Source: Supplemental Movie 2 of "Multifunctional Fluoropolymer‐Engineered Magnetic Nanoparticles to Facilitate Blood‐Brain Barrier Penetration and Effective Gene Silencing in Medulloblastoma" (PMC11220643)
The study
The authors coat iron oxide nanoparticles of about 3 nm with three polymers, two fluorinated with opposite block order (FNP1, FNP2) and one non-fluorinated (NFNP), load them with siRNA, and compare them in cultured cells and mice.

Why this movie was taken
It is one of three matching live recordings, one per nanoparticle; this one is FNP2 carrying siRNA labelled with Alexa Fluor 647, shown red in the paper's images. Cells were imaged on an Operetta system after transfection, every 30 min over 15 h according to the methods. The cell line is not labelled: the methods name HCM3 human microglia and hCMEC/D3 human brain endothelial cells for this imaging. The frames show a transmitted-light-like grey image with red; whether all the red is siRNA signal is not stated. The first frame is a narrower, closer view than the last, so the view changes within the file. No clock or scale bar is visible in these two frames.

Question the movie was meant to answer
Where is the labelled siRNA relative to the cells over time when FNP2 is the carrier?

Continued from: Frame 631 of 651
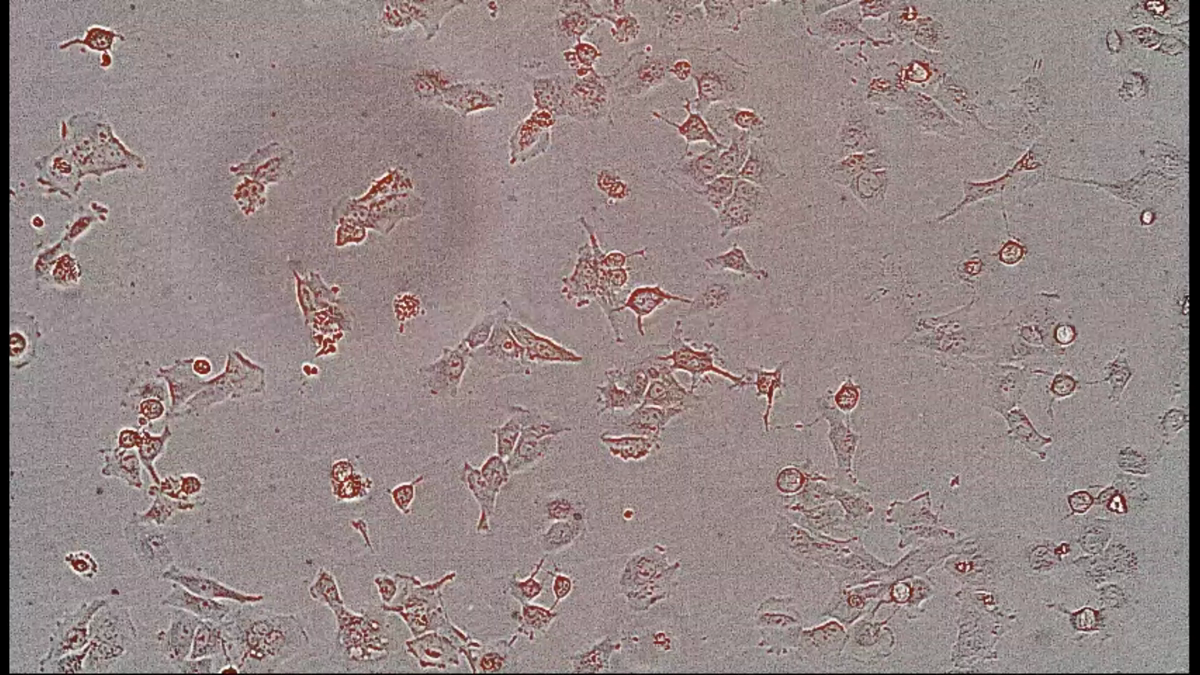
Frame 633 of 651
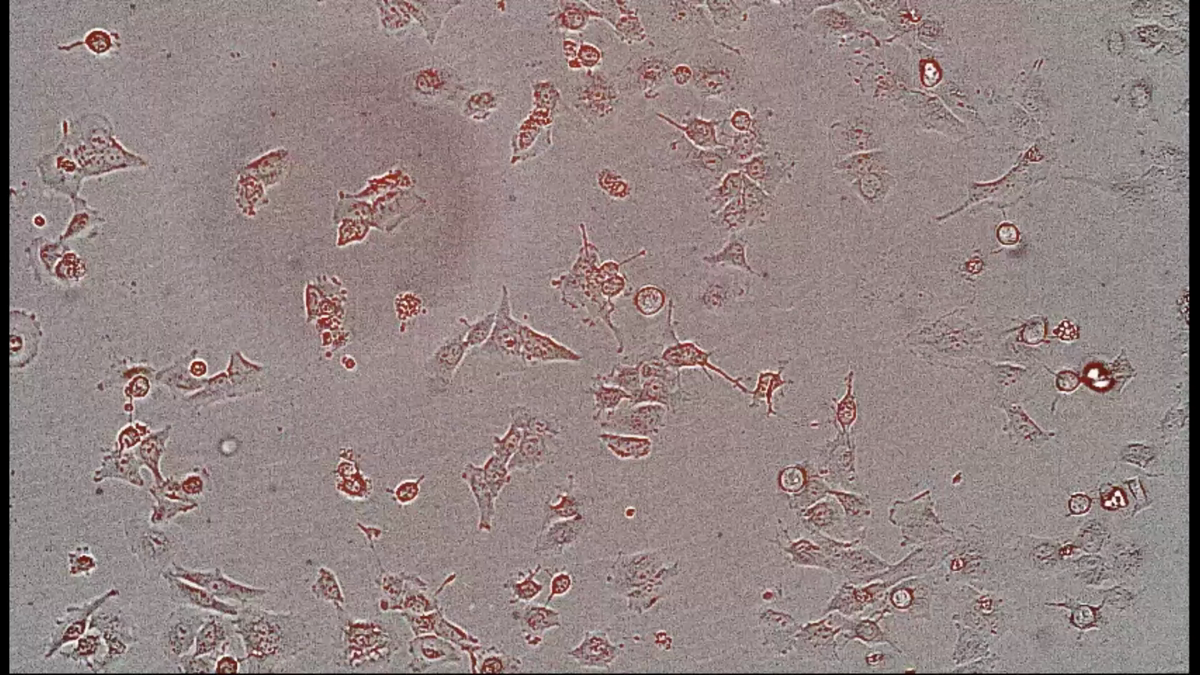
Rounded cells now take different fates as they step to a new acquisition. In the right-hand group, a smooth, bright round cell breaks up into a cluster of beads beside its surviving neighbour. This fits the blebbing of apoptosis, driven by cortical actomyosin, though unlike division it leaves no clean pair. Nearby, the round cell perched above a flat cell elongates into an attached spindle, so its rounding was reversible. The round cell with fine tethers stays round.

A large, very refractile sphere appears between that cell and its flat neighbour, where only a thread lay before. It probably drifted in as a dead cell or droplet. Its intense overlay rim again shows that optical density can mimic siRNA signal.

Near the centre, the dark spindle cell rounds into a pale sphere: early mitosis or detachment. Its overlay retreats to the rim, as thickness contrast predicts. Island cells keep granules, but uptake and cytosolic release remain unproven.

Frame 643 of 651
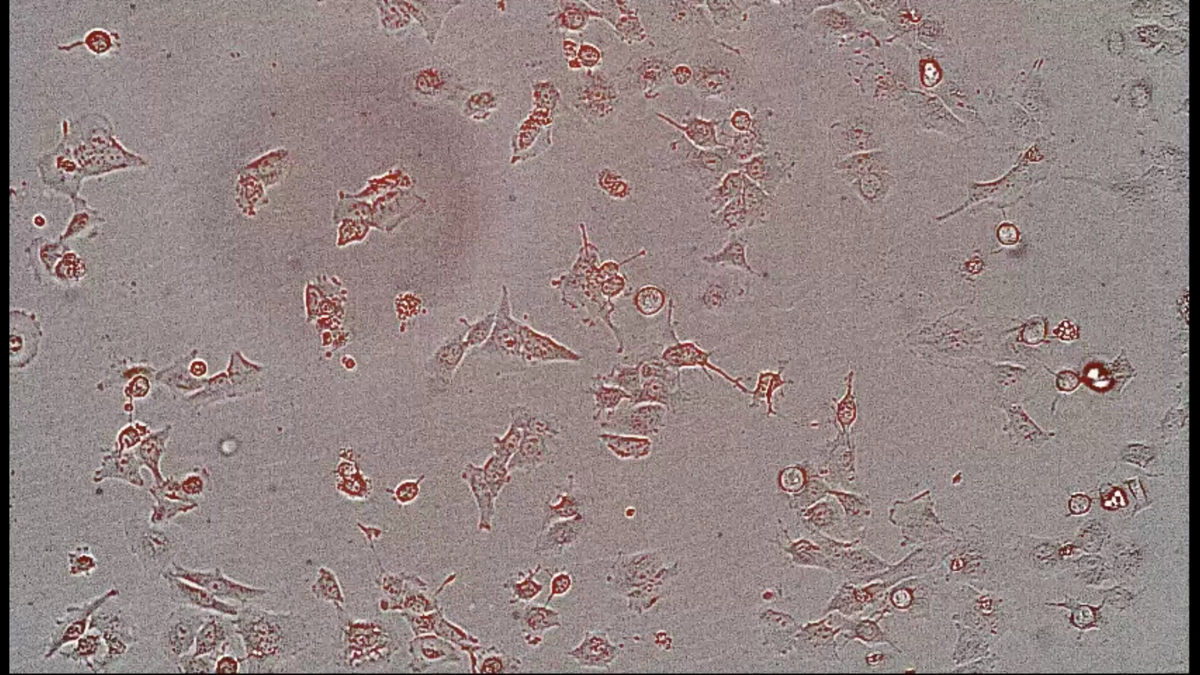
The cells show no movement, rounding, spreading or division over this interval. Even the smooth sphere beside the central branched cells and the newly arrived refractile sphere in the right-hand group stay fixed, so this is most likely one acquisition held on screen again, and it says nothing about how fast siRNA moves.

The held view still helps with location. In the arched sheet, a cell carries a compact overlay spot inside what looks like its pale nucleus. A nucleolus is naturally dense and could produce this without any siRNA, although a vesicle lying over the nucleus is also possible. A small, dense body well away from any cell carries equally strong overlay. Compact spots, including those I called possible endosomes in the flat island, therefore need a separate fluorescence channel to confirm them.

The smooth sphere has a textured interior but no clear metaphase plate, so early mitosis and detachment both remain open. No cytosolic release is evident.

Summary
These human brain-derived cells, microglia or endothelium, meet labelled siRNA on a polymer-coated carrier. Such carriers generally enter by endocytosis, and silencing requires siRNA to escape into the cytosol; neither step is resolved here.

The file joins two clips of held acquisitions. In the first view (frames 1–435, 14 acquisitions, about 6.5 h if they are 30 min apart), cells crawl, remake contacts and probably divide several times, most clearly around frames 101, 201, 401 and 435. A granular clump in the cluster persists to frame 369, then is lost by 401.

From frame 463 (18 acquisitions, about 8.5 h at 30 min) a wider, different population appears. The same cells, acquisition for acquisition, form the recording the authors supply for NFNP, so this clip cannot safely be assigned to FNP2: one of the two files probably carries the wrong footage. Its cells crawl and increasingly contract and part; the cell-covered area falls steadily from about 46% to 33% of the field, probably because actomyosin tension outlasts adhesion. Some rounded cells re-spread, some disappear and a few probably die.

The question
For FNP2 the movie gives at best a negative answer, and only in the first view. Overlay lies on cell margins, thick processes, rounded cells and compact granules, and almost all of it is darker than bare ground, strengthening as cells compact and fading as they flatten (101, 603, 633), so most is probably optical contrast. Overlay that is not dark covers only 0.1–0.3% of the first view and does not rise over 14 acquisitions. In the matching FNP1 recording the same kind of signal climbs from 0.3% to about 7.5% of the field by the fourteenth acquisition and gathers beside nuclei. Carrier-dependent uptake could explain that difference, but so could different display scaling, dosing or timing. The wide clip shows no rise either. Perinuclear granules (1, 435, 599) remain possible endosomes, but their contents are unproven, and overlay also marks cell-free bodies (435, 643) and a probable floating mass (579). Background tint shifts (611, 631) hide weak diffuse signal, so cytosolic release is neither shown nor excluded; with lipid carriers, release from a damaged endosome is partial and takes under 10 s [PMC12217163], so widely spaced acquisitions would miss the event itself. Silencing is not tested.

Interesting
1. No siRNA-like signal builds up in the FNP2 view, while the FNP1 recording fills with it. Weaker uptake, quenching on the carrier or dimmer display could each explain this. I am fairly sure of the difference on screen, and have low confidence that it reflects uptake. Raw Alexa 647 images at one exposure and scale for all three carriers, with a LAMP1 marker, would decide it.

2. The wide field loses cell-covered area while the first view and the FNP1 field do not. Rounded cells there take different fates: one re-spreads by frame 623, another breaks into beads by 633. Carrier toxicity, low density or a difference in cell line could explain it. I am fairly sure of the contraction and not of its cause. Untreated and polymer-only wells of the same line, with annexin V or a caspase reporter, would test this.

3. Cells probably keep dividing in the first view (frames 101, 201, 401, 435). If they took up siRNA, division would dilute it and shorten silencing. I am moderately sure of the divisions and have no evidence for dilution. A histone reporter with a separate Alexa 647 channel would allow daughter cells to be measured.

